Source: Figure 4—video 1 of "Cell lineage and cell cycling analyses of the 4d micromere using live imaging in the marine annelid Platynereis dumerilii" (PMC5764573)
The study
The authors film living embryos of a marine worm by confocal microscopy and follow, cell by cell, the descendants of one early cell, 4d, whose daughters are the left and right mesoblasts (ML and MR).

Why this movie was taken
It is the basic tracing of the ML lineage in one embryo (Sample A). The D quadrant was injected at the four-cell stage with mRNAs for HistoneH2A-mCherry (nuclei), mVenus-Cdt1(aa1-147) (nuclear cell cycle reporter) and EGFP-caax (membranes); uninjected parts stay dark. Fluorescence appears grey. Coloured spots were placed by hand on nuclei in Imaris: blue, ML lineage (traced extensively); orange, MR lineage (traced only partly); pink, putative primordial germ cells from both sides. Untraced cells have no spot. Single panel, 3D reconstruction, apparently from the posterior. One stack every 10 min for about 12 h, starting 8 h after fertilization; the last time point is then rotated 360 degrees. Scale bar 20 µm; clock is elapsed time.

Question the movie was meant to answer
How do the marked cells divide, move and become arranged over time?

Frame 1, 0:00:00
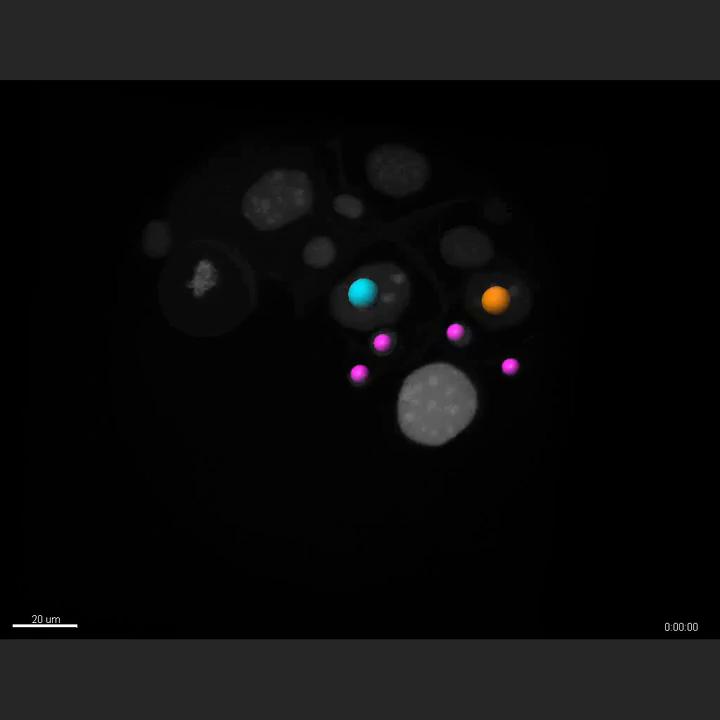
The D quadrant of this spirally cleaving embryo has already set apart its mesodermal founders. The micromere 4d has divided into left and right mesoblasts, ML and MR. In annelids, such cells typically act as stem-cell-like teloblasts, dividing unequally and repeatedly to lay down a mesodermal band on each side. HistoneH2A-mCherry shows the chromatin, mVenus-Cdt1 adds a nuclear signal that varies with cell cycle phase, and EGFP-caax outlines membranes. The tracing asks in what order, and along which axes, ML buds off its descendants, and where they and the putative germ cells end up.

At 8 h after fertilization, ML and MR are each a single cell with a large, intact interphase nucleus; ML's is roughly 24 µm long. Four putative germ cells with nuclei only about 6–7 µm wide lie beside them. Two per side would fit two very unequal divisions by each mesoblast before filming began, so germline and mesoderm may already be separating. The large, bright, unmarked nucleus next to them is probably that of the yolky macromere 4D. Other unmarked nuclei are probably mostly ectodermal 2d descendants. They are not cycling in step: one rounded cell has condensed chromosomes, placing it in mitosis, while its neighbours are in interphase.

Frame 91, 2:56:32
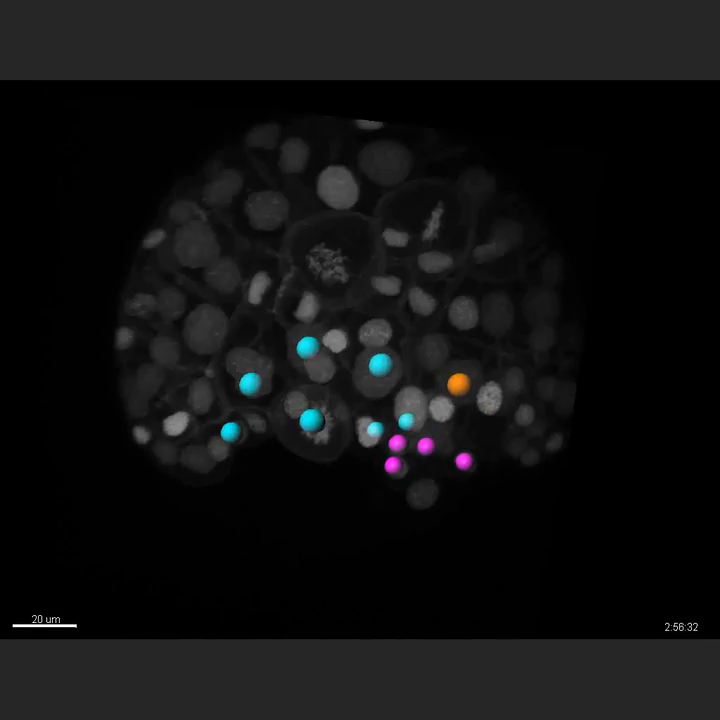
ML has switched from a single founder to a stem-cell-like series of divisions, reaching seven traced descendants in about three hours. It buds roughly every 30–40 min: a small cell beside the germ cells by 0:10, a second small one by 0:41, then larger ones by 1:11, 1:52 and 2:22. ML's own nucleus is lost from view as several of these buds appear, as expected if it is in mitosis, so the two small cells are probably successive buds rather than sisters. The larger buds spread out on ML's side, beginning a left mesodermal territory. One of them has divided by 2:46 and another has condensed chromosomes now. MR tracing is too partial to compare: a second spot shows only briefly, at 2:33–2:50.

The four putative germ cells show no division, consistent with a slow or arrested cycle. They draw together near the midline, from a spread of about 47 µm to 22 µm, perhaps carried by surrounding cells.

The macromere 4D also divides. Its large nucleus persists to 1:58, condensed chromosomes stand in its rounded cell at 2:02–2:09, and two masses separate by 2:16, leaving smaller, dimmer nuclei. Unmarked, probably ectodermal cells multiply greatly and asynchronously; two large, rounded ones are in mitosis now.

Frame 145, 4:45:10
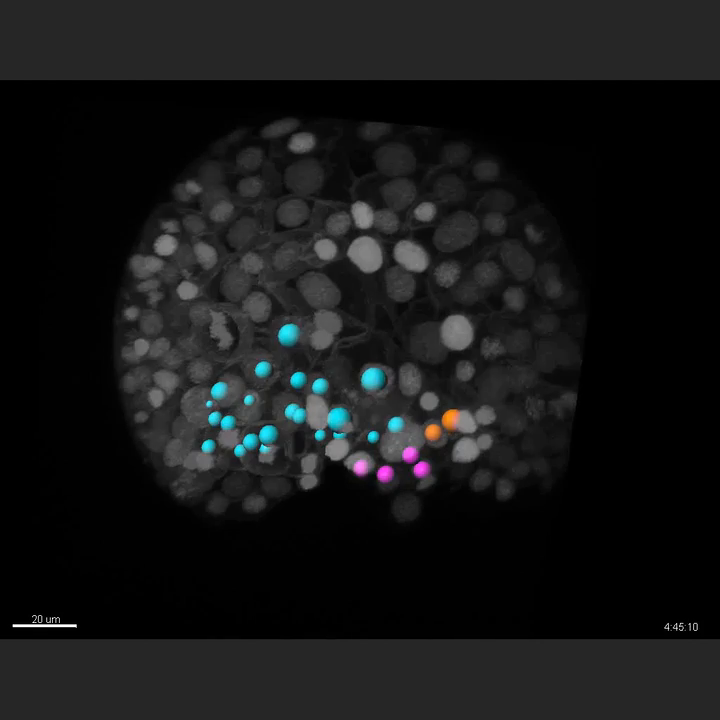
The ML lineage shifts into rapid proliferation, tripling from 7 to about 22 traced descendants in 1 h 49 min, with the fastest rise after 3:44. ML first divides once more: its chromosomes are condensed at 3:03, and by 3:10 it leaves a large cell and a smaller one close to the germ cells. The study's sub-lineage tracing names these 8ml and 8ML, so the small midline cell is what remains of the stem-cell-like line, and it does not divide again here.

The new proliferation therefore comes from the blast cells. The large cell near the midline, 8ml, has condensed chromosomes at 3:50, gains a smaller neighbour by 4:01, and is in mitosis again at 4:31, a cycle of about 40 min. Unequal division thus continues in ML's daughters. The territory stays roughly 55–60 µm wide, so new cells pack the left mesodermal region rather than extending it, as expected of cleavage without growth.

The four putative germ cells still do not divide and stay within about 19 µm, strengthening the case for a slow or arrested cycle. The MR branch shown splits into two by 3:10.

Nearby large, probably ectodermal cells enter mitosis around 2:56 and again by 3:33, suggesting cycles of under an hour in some.

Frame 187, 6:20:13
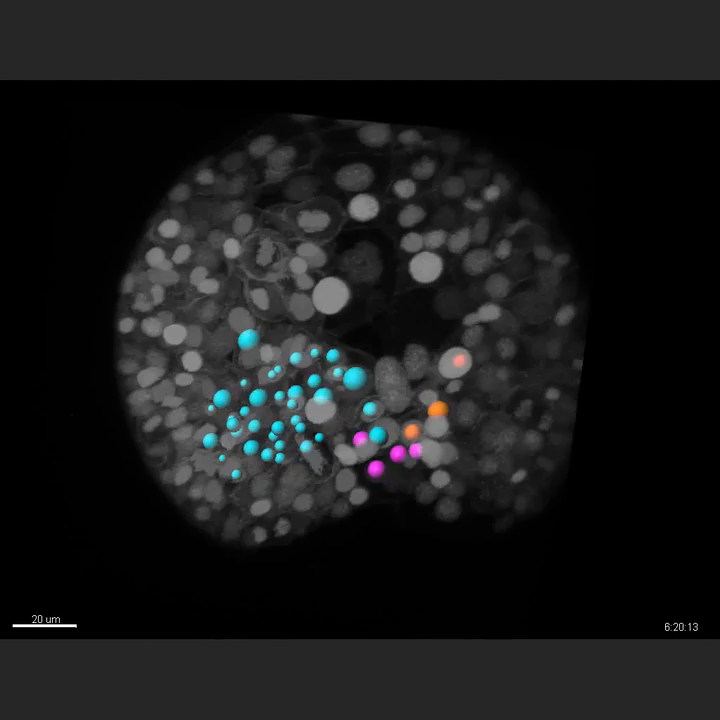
The ML lineage adds cells in a burst rather than steadily. It holds at roughly 22–24 visible descendants until about 5:19, reaches about 30 by 5:36, then settles near 36. Several descendants probably divide together, while others lag. Many new spots are small, and the main territory narrows to about 45–50 µm, so division continues to partition existing mesoderm into smaller, tightly packed cells.

The large blast cell nearest the midline persists as small cells accumulate beside it, forming a short row by 6:20. The study's sub-lineage tracing assigns both it and its small neighbours to 8ml, so this is continued unequal division of one of ML's daughters. The remnant of ML itself, 8ML, stays single beside the germ cells, so stem-cell-like budding has paused there.

The MR branch shown gains a third cell by 4:55, then spreads along about 25–30 µm, perhaps starting a right-hand band. The four putative germ cells still do not divide, but they rearrange, one moving in beside ML descendants. Two large unmarked cells separate from about 15 to 30 µm on either side of a dark area. The authors' annotated version of this embryo labels that area the posterior end, the future anus, so the surrounding tissue may be opening around it.

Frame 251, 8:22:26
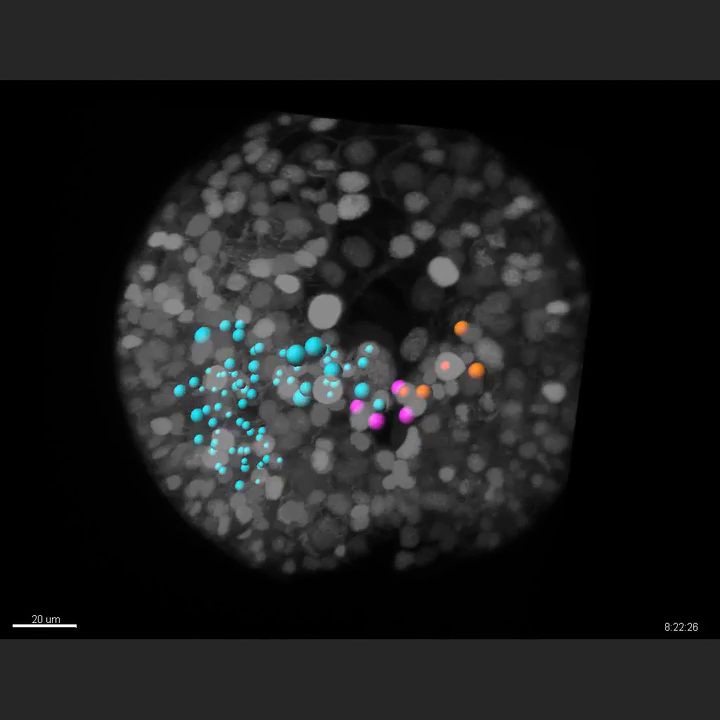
The ML lineage now changes its arrangement as well as its number. Its descendants roughly double to about 70–75 and sort into two parts: a broad lateral mass, and a narrower strip running to the germ cells at the midline. The gap between them is clear by 7:41, and the lateral edge moves outward about 10 µm, so earlier compaction gives way to spreading. The parts reflect birth order: the study's sub-lineage tracing assigns the strip largely to the 8ml clone, the last blast cell, leaving the mass to earlier ones. The strip's single large founder is later replaced by two similar large cells, both within 8ml.

The midline remnant 8ML, single since 3:10, divides by about 6:44. The traced MR cell beside the germ cells becomes two by 6:54, so the two sides may be timed alike. The MR branch grows from three to five cells.

The four germ cells still do not divide. They shift together by about 14 µm away from the ventral edge, toward the posterior end. Beyond them, probably ectodermal cells fill the broad notch, leaving a narrow ventral cleft; the authors' annotated version shows these cells moving to the ventral midline. This fits epiboly, which other work credits with internalizing twist-expressing 4d descendants by 15 h [PMC4008618].

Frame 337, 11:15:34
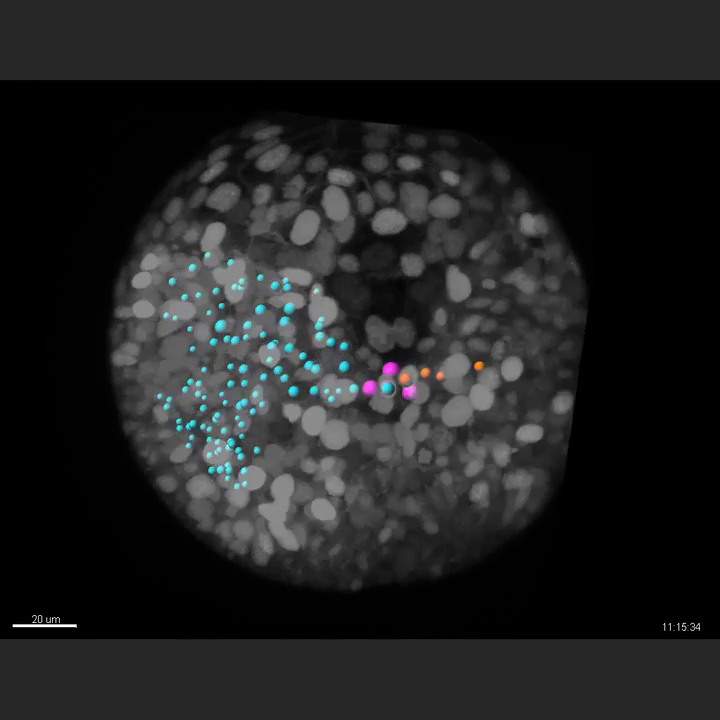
The ML lineage is now building a broad, nearly continuous left mesodermal field, and its growth appears to slow. Visible descendants rise from about 70–75 to roughly 110–125 in almost three hours, less than one doubling, although hidden cells make this approximate. The large medial founders give way to smaller cells, probably through division. Mesoderm spreads about 20 µm dorsally along the flank and beside the posterior end, while a dense cluster stays ventrally. The gap seen at 7:41–8:22 closes, yet the study's sub-lineage tracing shows 8ml's progeny still as a medial block, so clones meet without mixing widely. Cell rearrangement, rather than division alone, probably drives this extension.

Where traced, MR descendants form a thin chain leading away from the germ cells. All four germ cells remain visible and undivided until 10:45; one is probably hidden at 11:15. They stay clustered at the midline with an ML descendant among them. Sub-lineage tracing identifies this neighbour as progeny of 8ML, which grows only from two cells to three, by about 9:28.

The notch on the ventral side fills in between about 10:17 and 10:35, leaving at most a faint seam. The authors' annotated version labels the seam's closure as the ventral midline zipping up, which fits ectoderm from both sides meeting there. Many unmarked surface nuclei have become large and oval, perhaps reflecting longer interphases or early differentiation.

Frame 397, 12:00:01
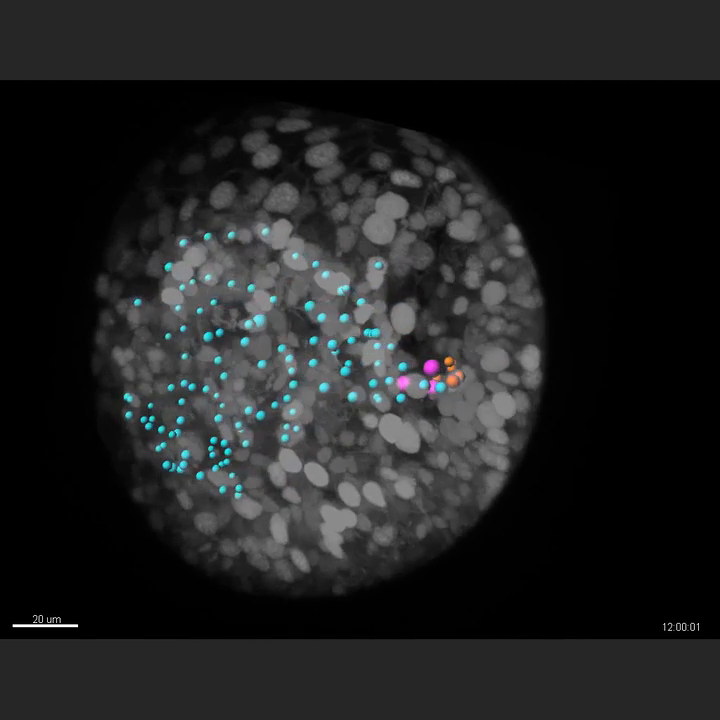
The embryo changes only modestly in its last 45 minutes. Recording ends at 12:00:01, after which the view turns a single time point, so later shifts are not cell movements. ML descendants show no clear new burst of division, consistent with slower growth, though hidden cells still limit the count. Division has not stopped, however: in the study's sub-lineage tracing, the midline progeny of 8ML rise from three to five by about 11:38.

All four putative germ cells are visible again by 11:52, confirming that one was only hidden at 11:15. They have not divided, and they stay at the midline, ventral to the dark posterior end, with 8ML and MR descendants among them. The traced MR branch probably gains a cell by 11:32.

Turning the left flank into view shows the ML mesoderm as a broad, curved field, about 98 µm wide including its midline cells and 82 µm high. Before the turn it measured about 77 by 78 µm. Its dense lower cluster opens into looser groups, so some of the crowding noted earlier came from viewing a curved layer obliquely. The MR chain foreshortens into a clump, suggesting it follows the opposite curve away from the germ cells.

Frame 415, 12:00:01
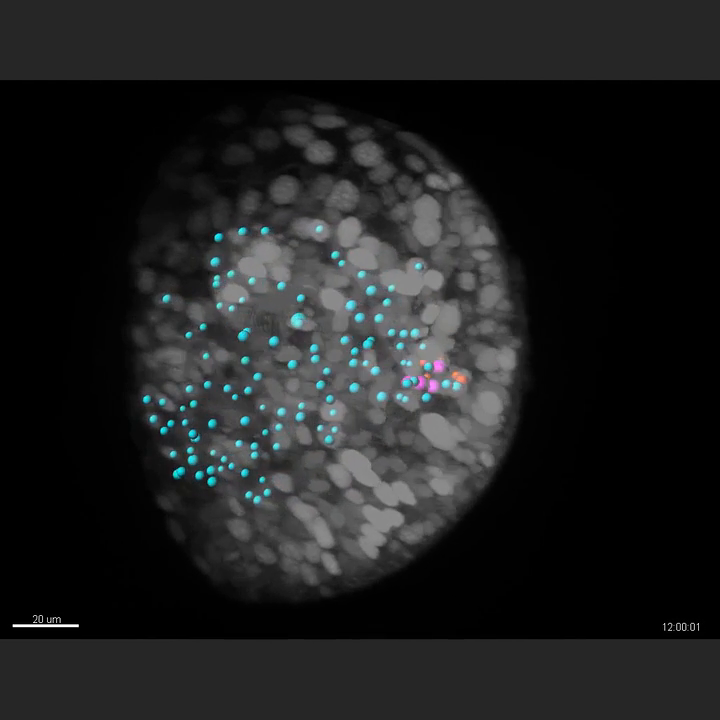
No development occurs here: the clock stays at 12:00:01 and only the viewpoint turns, so none of these shifts is migration or division. The turn does reveal depth. The oval unmarked, probably ectodermal nuclei just below the germ cells swing about 12 µm across the view, whereas the four germ cells shift only about 2–3 µm. The germ cells therefore probably lie deeper than this outer layer, which supports the earlier idea that epiboly helped internalize them.

Some traced MR cells move the opposite way, passing behind the germ cells as ML's upper cells swing forward. This fits left and right mesoderm curving along opposite flanks, with the germ cells near their shared midline.

ML mesoderm, from its lateral edge to its midline cells, still spans about 97 µm and is about 85 µm high, and its lower cluster spreads into separate cells. Its upper cells arch around bright unmarked nuclei, although these may lie at another depth. The dark far flank may be uninjected or poorly imaged, so it need not lack cells.

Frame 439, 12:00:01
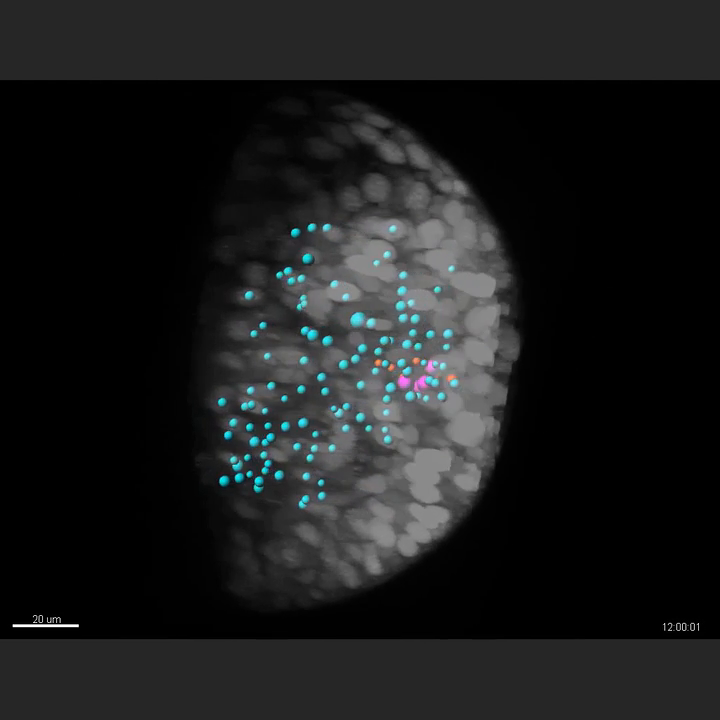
No development occurs: the clock is still 12:00:01 and only the viewpoint turns. This near-side view shows the layering more directly. The germ cells lie roughly 20–30 µm inside the posterior surface, with large unmarked, probably ectodermal nuclei outside them. That strengthens the evidence that they have been internalized, although how they got there cannot be read from a single time point.

Left and right mesoderm flank the germ cells at depth. Traced MR descendants slide behind them by up to about 14 µm and open from a clump into a row, while ML's upper cells swing the opposite way in front. The bright nuclei that ML's upper cells arch around swing farther than those cells, about 33 versus 23 µm. They are therefore probably more superficial, consistent with ectoderm covering mesoderm.

ML's territory narrows from about 94 to 70 µm by foreshortening, but keeps its height of about 83 µm, as expected of a curved sheet. Nuclei stretched along the depth axis probably reflect poorer axial resolution rather than true elongation.

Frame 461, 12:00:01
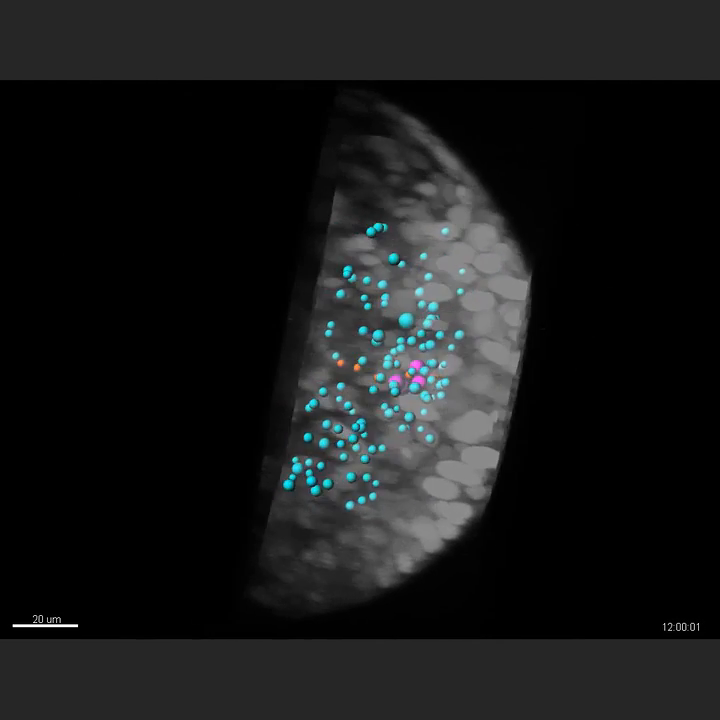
No development occurs here, because the clock is still 12:00:01 and only the viewpoint turns. Seen nearly in profile, the tissue layers are clearer: large, oval, probably ectodermal nuclei form an outer posterior layer, and the germ cells and mesoderm lie beneath it.

ML mesoderm extends inward as well as around the flank. Its lower cluster lies roughly 25–40 µm deeper than the germ cells, close to the deep limit of the imaged volume, so the lineage may continue beyond what can be traced. Its apparent width falls from about 70 to 53 µm while its height stays near 83 µm. The traced MR chain also runs about 20 µm inward from the germ cells, as expected of a band extending away from a posterior source.

Three germ cells are distinct; the fourth is probably overlapped. One correction: the flat posterior edge is where the imaged volume ends, so the earlier 20–30 µm depth for the germ cells is probably a minimum.

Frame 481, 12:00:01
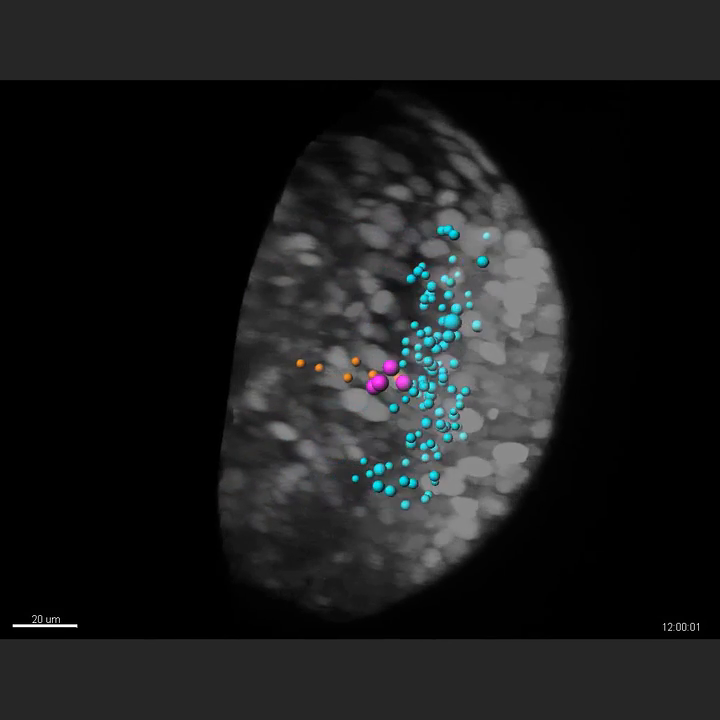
No development occurs here: the clock is still 12:00:01 and only the viewpoint turns. Seen nearly edge-on, the ML mesoderm proves to be a thin, curved sheet rather than a solid mass. Its main part narrows to about 20–25 µm across while its height stays near 85 µm, so much of the apparent crowding is cells overlapping along the line of sight. The sheet runs roughly parallel to the large, bright, probably ectodermal nuclei outside it, and its lower end curls away from them, probably inward.

All four germ cells separate from the ML cells that overlapped them, confirming that the fourth was only hidden in profile. They cluster against the middle of the sheet's inner side, and the traced MR chain leaves them on the opposite side for about 25–30 µm. This supports left and right mesoderm diverging from a shared midline. MR's thinness still cannot be taken as left–right asymmetry, because its tracing is partial.

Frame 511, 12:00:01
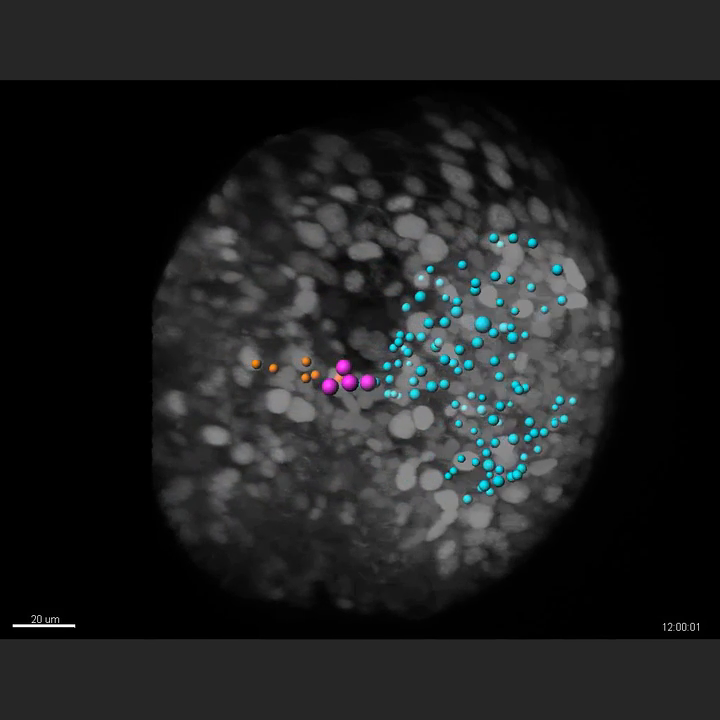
No development occurs here: the clock is still 12:00:01 and only the viewpoint turns. It has passed edge-on, so the tissue is now seen from its inner, anterior side and left and right are mirrored. As the ML mesoderm opens towards face-on, it spreads from a narrow band to about 60 µm across, while its height stays near 84 µm. This supports a thin, curved sheet whose cells looked crowded only because they overlapped. The sheet is not uniform: its medial edge tapers towards the germ cells, whereas the lower cluster swings away from them and lies more laterally.

All four putative germ cells are now distinct within about 12 µm. They sit between ML's medial edge and the traced MR chain, which runs about 25 µm the other way, so the cluster marks the meeting point of the two mesodermal halves. Above them, the upper ML cells border the dark region with few nuclei that the authors label as the posterior end, the future anus. Yolky cytoplasm or uninjected cells could both make it dark. Paired large unmarked nuclei flank the germ cells at similar distances, perhaps reflecting bilateral symmetry, but their lineage and depth are unknown.

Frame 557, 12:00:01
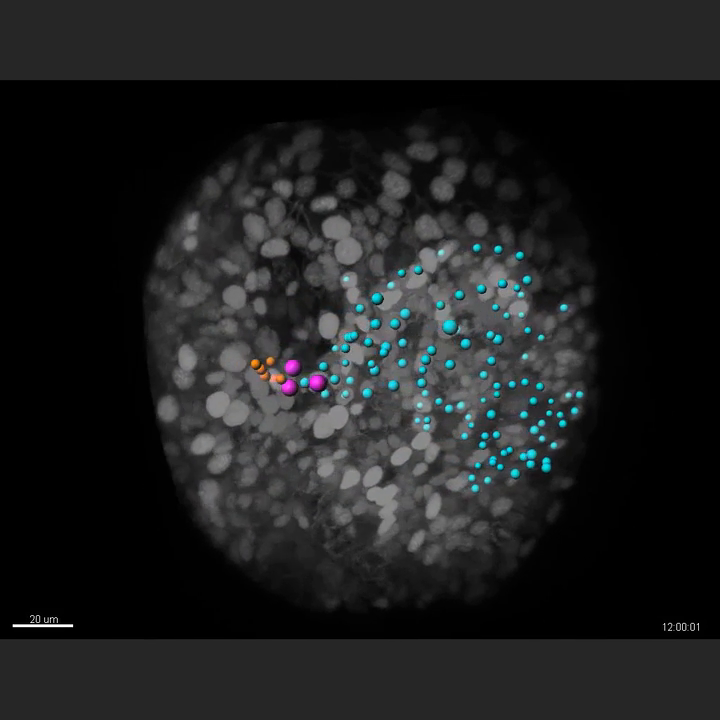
No development occurs here: the clock is still 12:00:01 and only the viewpoint turns. The ML mesoderm is now seen broadly face-on, widening from about 60 to 85 µm while its height stays near 80 µm. Its descendants separate into an upper arc, a medial part tapering to the germ cells and a looser lower lateral cluster, again showing a thin, curved sheet.

As ML opens, the traced MR chain shortens from about 27 to 8 µm and becomes a clump. The chain therefore now points largely along the line of sight, as expected if the two halves follow differently oriented flanks. Many unmarked, labelled nuclei surround it; some could be untraced MR cells.

Two of the four putative germ cells slide into overlap, so three remain distinct; none has been lost. The turn reveals an ML descendant between germ cells, supporting the earlier suggestion of a close companion. Whether they touch or signal cannot be judged from nuclear spots.

